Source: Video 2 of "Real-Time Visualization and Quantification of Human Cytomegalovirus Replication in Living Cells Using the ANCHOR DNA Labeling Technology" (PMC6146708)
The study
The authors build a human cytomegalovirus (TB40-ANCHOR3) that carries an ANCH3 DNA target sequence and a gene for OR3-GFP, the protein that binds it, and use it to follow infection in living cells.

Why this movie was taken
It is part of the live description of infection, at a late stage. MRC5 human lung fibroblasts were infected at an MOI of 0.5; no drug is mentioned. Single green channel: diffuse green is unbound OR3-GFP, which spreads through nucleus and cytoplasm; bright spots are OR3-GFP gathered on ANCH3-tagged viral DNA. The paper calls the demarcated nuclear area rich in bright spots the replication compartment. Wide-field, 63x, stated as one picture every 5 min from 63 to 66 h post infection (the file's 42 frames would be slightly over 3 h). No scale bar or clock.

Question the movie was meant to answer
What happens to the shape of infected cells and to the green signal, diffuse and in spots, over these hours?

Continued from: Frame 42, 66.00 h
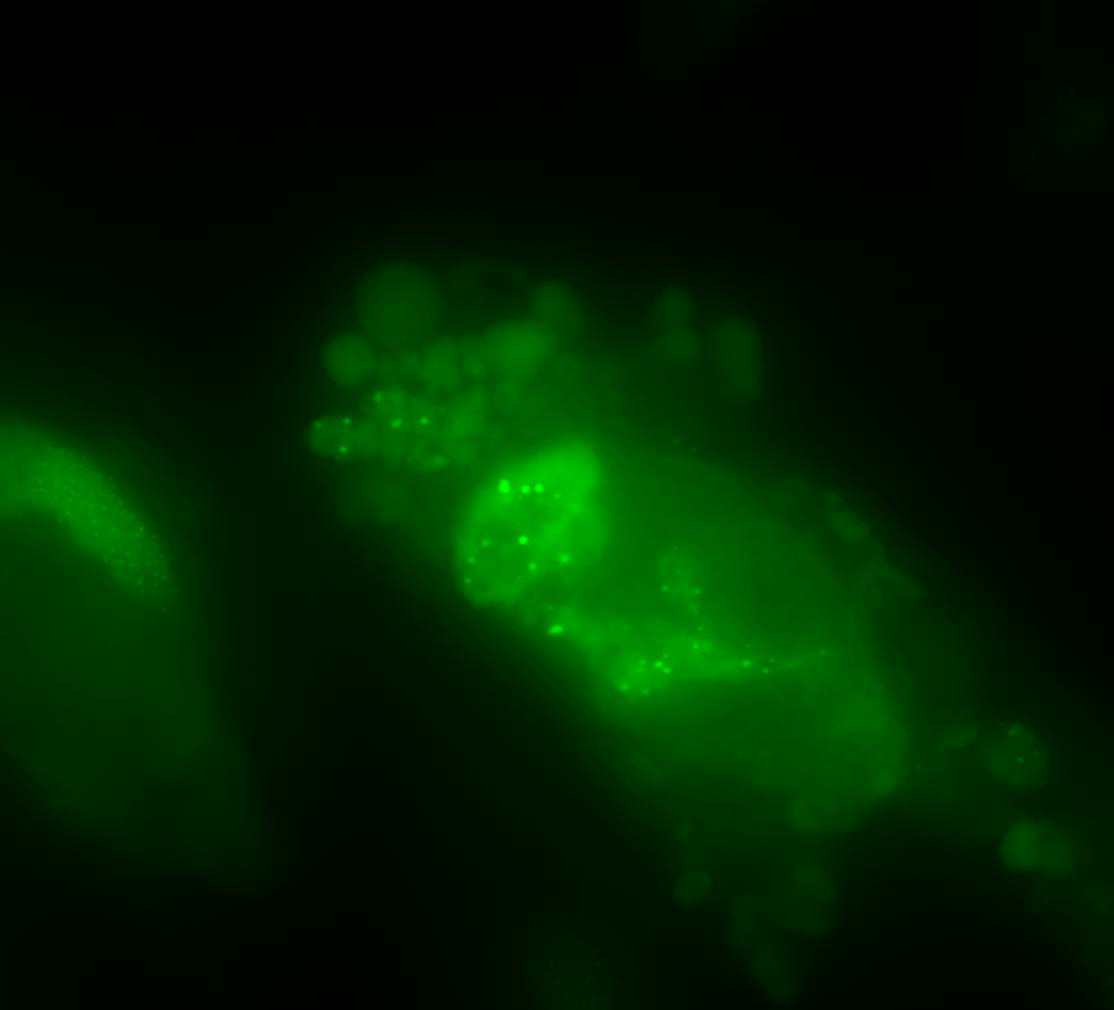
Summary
In these late-infected fibroblasts, HCMV genomes concentrate in nuclear replication compartments. OR3-GFP made from the virus marks tagged DNA as spots, and its unbound pool fills nucleus and cytoplasm. From 63.00 to about 63.9 h the central cell stays spread, with a densely spotted nuclear domain beside a smoother one. Near 64.0–64.1 h its long end retracts and blebs appear, probably through lost adhesion and actomyosin tension; by 64.17 h the other end's thin process is gone too. The cell is shortest and roundest at about 64.6–64.9 h. Its nucleus is folded by 64.39 h and reopens with scattered spots by 64.76 h. Between 64.90 and 64.98 h the cell abruptly lengthens and narrows, and nuclear contents move out with the advancing margin. By 65.05 h two genome pools remain, joined by a thin strand. The displaced mass then breaks up: by 65.49 h spots lie among the blebs, and an oval remnant stabilises from 65.71 h. At 66.00 h blebs and detached fragments surround an elongated body that still holds OR3-GFP. The neighbour keeps its shape and spotted nucleus throughout.

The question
The movie answers this clearly for one cell, but only partly for infected cells in general. That cell goes from spread (63.00 h) through retraction (64.10 h) to nearly round (64.6–64.9 h), then elongated, blebbing and fragmenting (64.98–66.00 h). Its diffuse OR3-GFP enters blebs and fragments but persists in the body; the total in view ends within about 5% of its start relative to the neighbour, so wholesale lysis is not seen. Its spots go from many and densely packed (63.00 h) to loosened (64.76 h), split (65.05 h), and fewer, coarser, brighter and partly among blebs (66.00 h). Thickening, mid-movie saturation and focus prevent reading local brightness or spot number as OR3-GFP or genome amounts. The authors' legend calls this apoptosis leading to lysis and release of fluorescent material, possibly virus particles. Shed fragments fit that release, but the movie reports neither caspase activity nor virions.

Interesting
First, collapse starts abruptly in one cell while its neighbour stays stable. Apoptosis is one candidate; HCMV-infected fibroblasts can also end in caspase-independent fragmentation (PMC2528007), typically later than here. The timing is clear, the cause unknown. In another movie of the study, a blebbing fibroblast faded to debris only many hours later, so lysis may lie beyond this movie. Caspase and membrane-integrity reporters, caspase inhibitors and many cells including uninfected controls would help.

Second, the cell re-elongates within five minutes, as nuclear contents cross much of it, yet spots later hold their pattern in the remnant and thread. Contraction across the cell may squeeze a cohesive, genome-rich matrix through a weakened envelope. In apoptotic cells, ROCK-driven contractility is needed for nuclear fragmentation and for moving DNA into apoptotic bodies (PMC8508646). Movement and elongation are fairly certain, rupture moderately likely, the force unknown. Lamin and envelope markers, ROCK or myosin inhibitors and fast three-dimensional imaging could test this.

Third, spots become fewer and coarser, and some appear in blebs and a detached fragment. Genomes may cluster, lose OR3-GFP or degrade, and fragments might carry viral DNA away. Its presence there is probable, infectivity unknown. Membrane and capsid labels, viral DNA hybridisation and electron microscopy would test this.

